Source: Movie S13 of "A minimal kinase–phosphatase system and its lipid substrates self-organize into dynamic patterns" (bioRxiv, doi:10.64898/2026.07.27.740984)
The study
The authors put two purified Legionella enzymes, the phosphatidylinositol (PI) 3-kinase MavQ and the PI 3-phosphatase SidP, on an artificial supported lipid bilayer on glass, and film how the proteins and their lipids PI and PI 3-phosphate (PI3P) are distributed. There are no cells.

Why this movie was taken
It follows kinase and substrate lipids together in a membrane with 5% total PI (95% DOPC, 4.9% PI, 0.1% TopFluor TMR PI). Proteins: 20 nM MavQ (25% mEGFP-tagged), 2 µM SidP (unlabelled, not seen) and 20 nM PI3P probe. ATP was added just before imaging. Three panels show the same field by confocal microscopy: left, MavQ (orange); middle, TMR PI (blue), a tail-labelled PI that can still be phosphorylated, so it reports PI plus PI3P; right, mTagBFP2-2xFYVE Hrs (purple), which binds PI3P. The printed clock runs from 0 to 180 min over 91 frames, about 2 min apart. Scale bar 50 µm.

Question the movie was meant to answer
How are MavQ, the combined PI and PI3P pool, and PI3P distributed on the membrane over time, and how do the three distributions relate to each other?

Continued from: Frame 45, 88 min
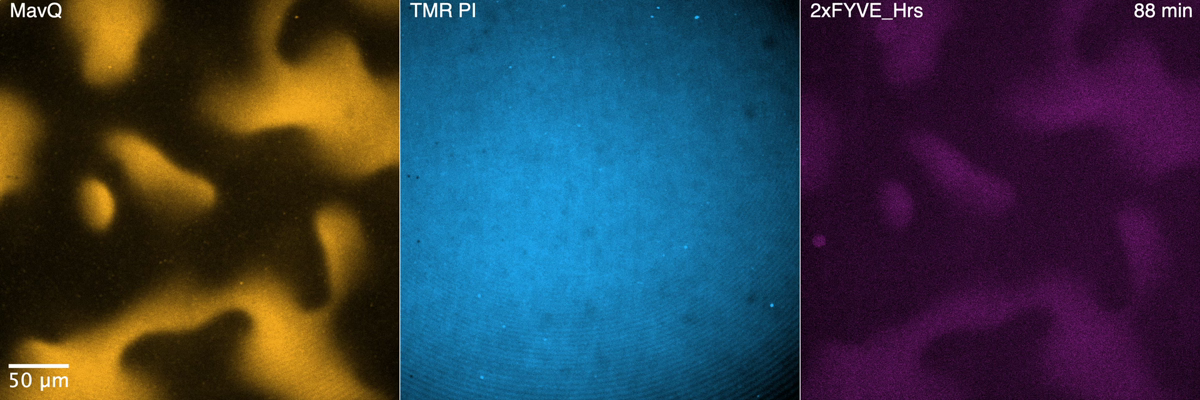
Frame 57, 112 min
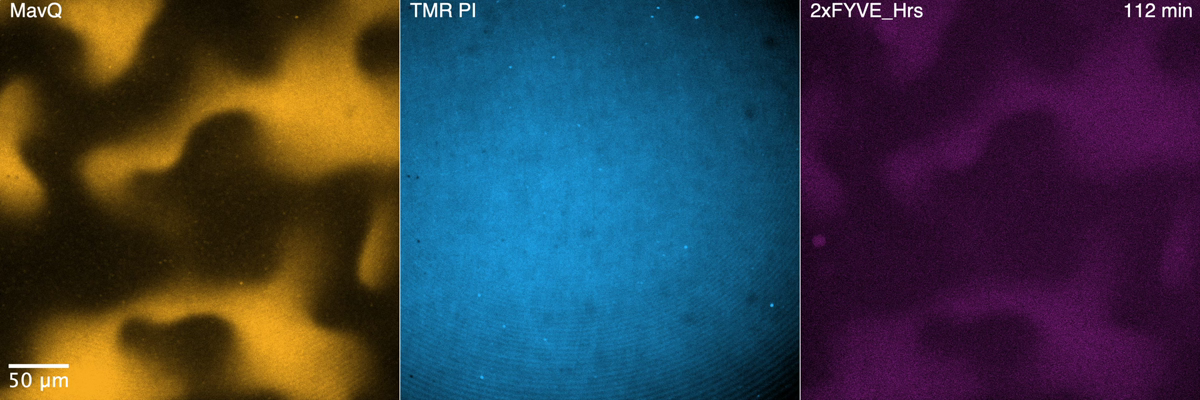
The MavQ–PI3P system now starts a domain in cleared membrane, not just from an existing wave. A faint, broad MavQ haze appears by 94–96 min, separated by a dim gap of about 20–25 µm from the central fragment, and by 104 min it is a distinct patch with matching FYVE. Signal rises across the whole patch instead of advancing from an edge, so recovered membrane probably re-excites locally, perhaps seeded by residual PI3P or PI3P diffusing from the fragment. The 40 µm oval, by contrast, shrinks to a spot at 90 min and is gone by 92 min.

The bottom bridge thins at its right end by 92 min and breaks free as a bean-shaped piece at 94 min. That piece fuses with the central fragment by 96 min, giving it a bulbous tip; the fragment then hooks and shrinks to a spot by 104 min. By 108 min the new patch links the upper-right and left-edge domains; the left link is broken by 112 min, leaving a band with a sharp lower rear.

MavQ refills the bridge gap by 104 min and another hollow opens, recreating an arch much like that at 88 min. This hints at a local activation–clearing cycle of roughly 20 min, with SidP probably resetting it.

TMR PI stays about 2% lower under MavQ.

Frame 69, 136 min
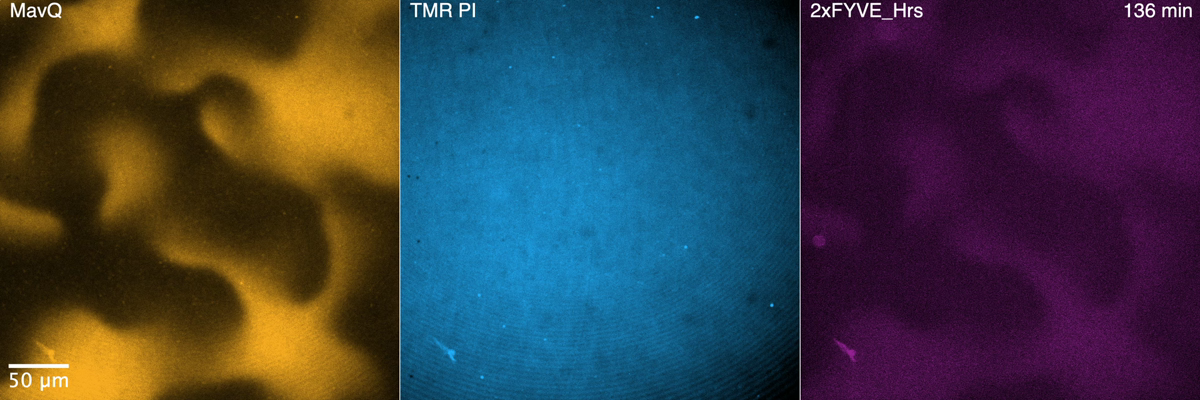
The MavQ–PI3P circuit is still cycling after two hours, and its rhythm now repeats. The bottom arch opens on its left by 114 min, a new hollow appears beneath it by 118 min, MavQ closes the gap by 122 min, and the arch opens again by 134 min. With the earlier break at about 94 min, this gives a local period of about 20 min, and across the field the MavQ pattern recurs most strongly after about 18 min, probably from self-recruitment followed by SidP-driven clearing. The upper wave still moves left at nearly 5 µm/min, but rears across the field now average 3–4 µm/min, slower than the early waves. ATP and recoverable PI still support cycling, though one of them, or the balance of the two enzymes, may be changing.

The upper wave joins the left-edge domain by 122 min, forming a Y whose upper stem has separated by 132 min and whose left arm by 136 min. The remnant becomes a crescent with a diffuse face spreading right, re-exciting cleared membrane. Meanwhile a tongue from the upper wave touches the arch's free tip at 120 min, breaks from the bottom domain by 122 min, then curls into a tightening hook on the upper-right domain. This is the clearest spiral candidate yet, but no full turn is established.

FYVE follows these changes. TMR PI stays 2–3% lower under MavQ; the new fleck visible in all three channels is probably debris.

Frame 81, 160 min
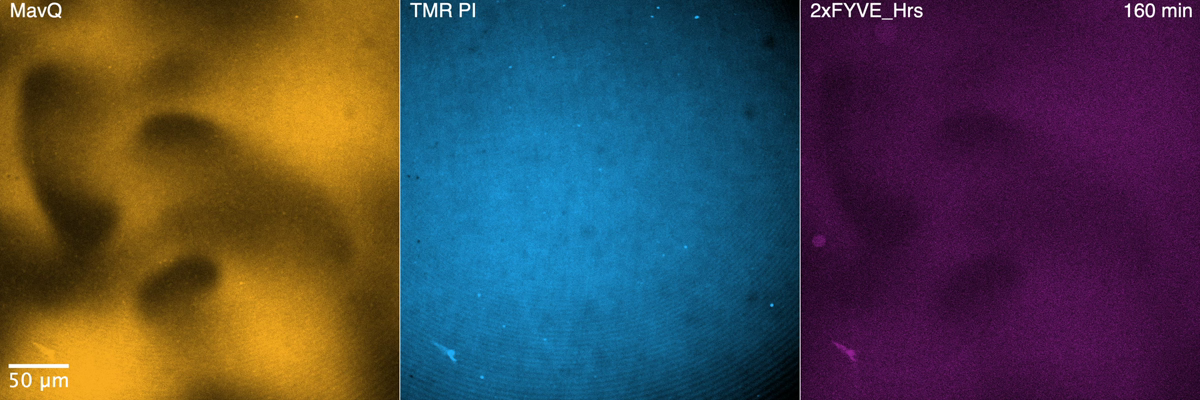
The MavQ–PI3P state now dominates the membrane: bright waves crossing cleared bilayer have given way to isolated MavQ-poor pockets in a nearly continuous kinase-rich sheet. Domain coverage rises from just over a third of the field at 136 min to about 55% at 152 min and over 70% at 160 min. The crescent joins the bottom domain's arm by 138–140 min, and the spreading fronts then close off the cleared areas. The hook vanishes by 140 min, so that spiral candidate failed.

The pockets still behave as moving wakes. The bottom hollow detaches and travels upward at about 5 µm/min, sharp rear leading, while MavQ refills membrane below it, roughly as the 20 min cycle predicts. The large central pocket, however, mostly fills between 156 and 160 min, too fast for fronts at 5 µm/min, so MavQ probably re-excites across it.

Even the cleared membrane has brightened in MavQ over the past hour, while FYVE in the dense domains has stayed level. The takeover may therefore reflect slow MavQ accumulation, weakening SidP, or neighbouring regions activating nearly in phase; one cycle cannot tell. FYVE shows the same pockets at low contrast, fitting widespread PI3P. TMR PI shows the inverse, about 1% brighter in the pockets than in the sheet around them.

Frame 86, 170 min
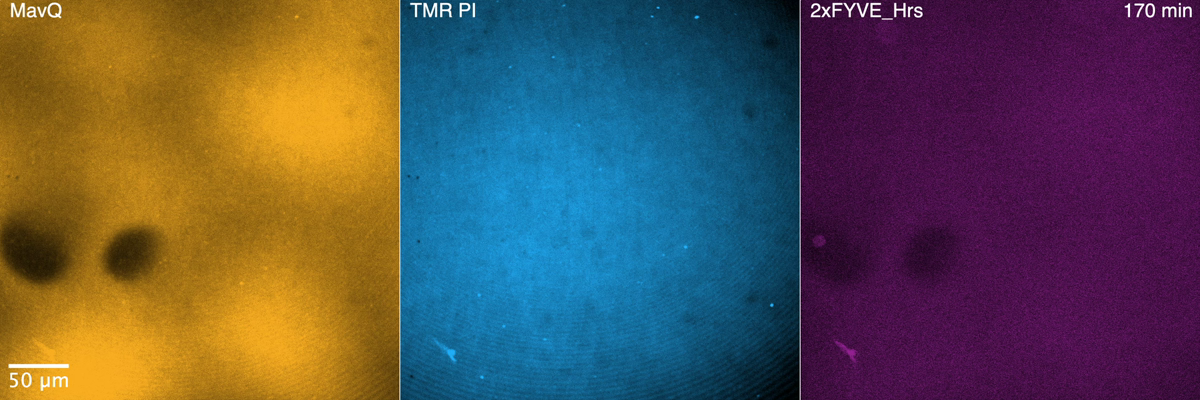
The MavQ–PI3P sheet keeps closing in, covering over 90% of the field by 164 min, but clearing is still active in two places. MavQ fades back into the upper central pocket across its whole area, leaving it barely visible by 166 min, and refills the long left pocket from its upper arm, so recovery there looks like local re-excitation rather than a front closing in.

The lower hollow stops moving upward and shrinks to a spot about 30 µm wide by 166 min, then regrows to roughly 45 µm by 170 min while shifting left. SidP, though unseen, probably remains active enough to expand a small PI3P-poor spot, so complete SidP failure is unlikely. The remaining left pocket also moves left at about 3 µm/min, sharp edge leading and diffuse MavQ recovery behind.

The surrounding sheet shows no broad clearing, and its brightest regions barely move. That weakly favours a lasting shift toward MavQ over brief synchrony. FYVE shows the same two pockets as PI3P-poor; TMR PI is about 1% brighter inside them, so lipid returns where MavQ clears.

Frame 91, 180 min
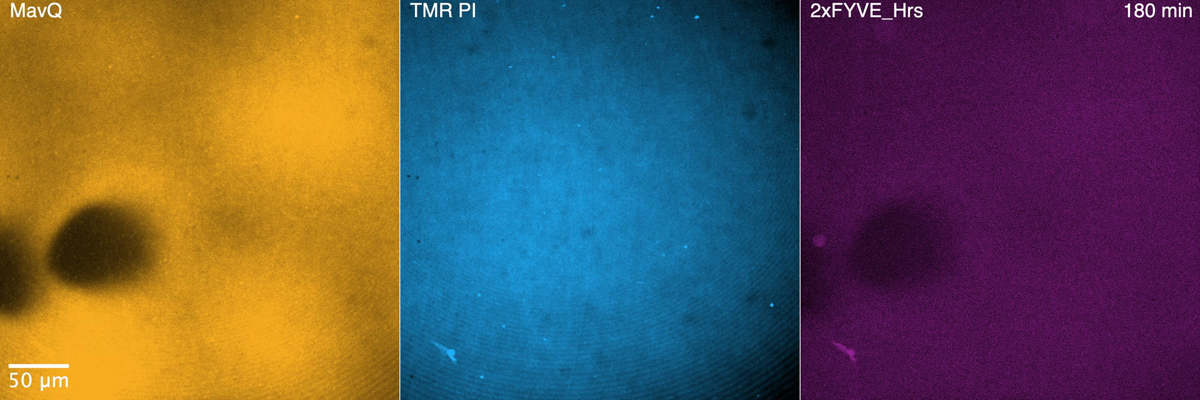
SidP-opposed clearing is still active at three hours: the small MavQ-poor pocket that had nearly closed now grows from about 45 to nearly 90 µm long. Its sharp left edge cuts into the MavQ sheet at about 5 µm/min, as wave rears did earlier, while its opposite edge hardly moves and becomes diffuse by 180 min. MavQ recovery there is probably just starting to balance PI3P loss. This weakens my earlier reading of a sheet steadily closing in; MavQ still dominates, but remains locally excitable. The neighbouring pocket drifts left and is only partly in view at 180 min, and the MavQ strip between them narrows without breaking. A faint dimming to the right of the larger pocket may be another clearing, but is too weak to call.

FYVE shows the same expanding pocket, so kinase and accessible PI3P are lost together. TMR PI is slightly brighter inside it, by about 1%. Throughout the movie MavQ and PI3P share patterns while the combined pool carries a faint inverse of them, so PI and PI3P interconvert in place and MavQ-dense membrane holds slightly less labelled lipid.

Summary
MavQ makes PI3P from PI, and earlier work indicates that PI3P recruits more MavQ. SidP, unseen here, opposes this by dephosphorylating PI3P. At 0 min neither MavQ nor PI3P is detectably patterned. Patches form by 6 min and become bands by 12 min. These travel with a diffuse front, where MavQ probably builds up gradually, and a sharp rear, where kinase and PI3P are lost abruptly; rears move at about 5 µm/min early and 3–4 µm/min after about 90 min. From 24 to 88 min waves fuse when fronts meet, break at thin necks, and vanish when small or narrow. Some collision remnants become polarized again and travel on. From about 96 min MavQ also rises across cleared membrane outside bright domains, and one region opens and refills roughly every 20 min. MavQ coverage grows slowly to about a third of the field, then jumps to over 90% between 140 and 164 min, leaving moving cleared pockets. One pocket still expands at 180 min, so clearing has become rarer but has not stopped.

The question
MavQ and accessible PI3P share the same changing pattern, while the combined PI and PI3P pool carries a faint inverse of it. FYVE matches MavQ bands at 40 min, branched domains at 62 and 112 min, and the cleared pocket at 180 min. TMR PI looks uniform by eye because a fixed illumination gradient dominates it, but with that gradient removed it is about 1–2.5% lower under MavQ, lowest near the dense rear, and about 1% brighter in the late pockets. PI3P is therefore enriched by local conversion, not by gathering of the pool, and MavQ-dense membrane slightly excludes labelled lipid.

Companion movies help with the cause. Labelled PC, which MavQ does not phosphorylate, shows a similar dip of about 3%, so the exclusion is not specific to PI; crowding by bound protein is a likely reason. With 1% total PI, labelled PI is instead 7–11% brighter under MavQ, so MavQ does not simply dim the dye, and scarce substrate can be gathered. In another reconstituted system, bacterial MinDE waves likewise push a lipid-anchored protein into their minima [PMC6158289].

The movie answers the question clearly for MavQ and PI3P and, after correction, for the total pool. FYVE edges run about 2–3 µm (half a minute) ahead of MavQ's, but sequential channel capture could cause that. The size of the true lipid deficit is uncertain, and saturation hides TMR PI at 0 min.

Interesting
1. Labelled PI is weakly excluded here, yet enriched when PI is scarce. This suggests that general crowding and substrate binding compete. The signs are clear; the mechanism is not. Titrate PI between 1 and 5%, label PI and PC in one bilayer, and check dye lifetime to rule out quenching.

2. Waves fuse front to front instead of annihilating at once, and some remnants regain polarity, while small or narrow domains disappear. Slow inhibition, membrane recovery and a critical size could all contribute. Vary SidP concentration and measure remnant lifetime and the delay before re-excitation, and confine reactions to bilayer corrals of graded size.

3. The field shifts from MavQ waves on cleared membrane to cleared pockets in a MavQ sheet. MavQ in cleared membrane rises for over an hour beforehand, which favours slow MavQ accumulation or weakening SidP over chance synchrony, but permanence is uncertain. Film replicates for longer, add fresh SidP late, assay its activity over time, and label SidP to see whether it concentrates at rears.

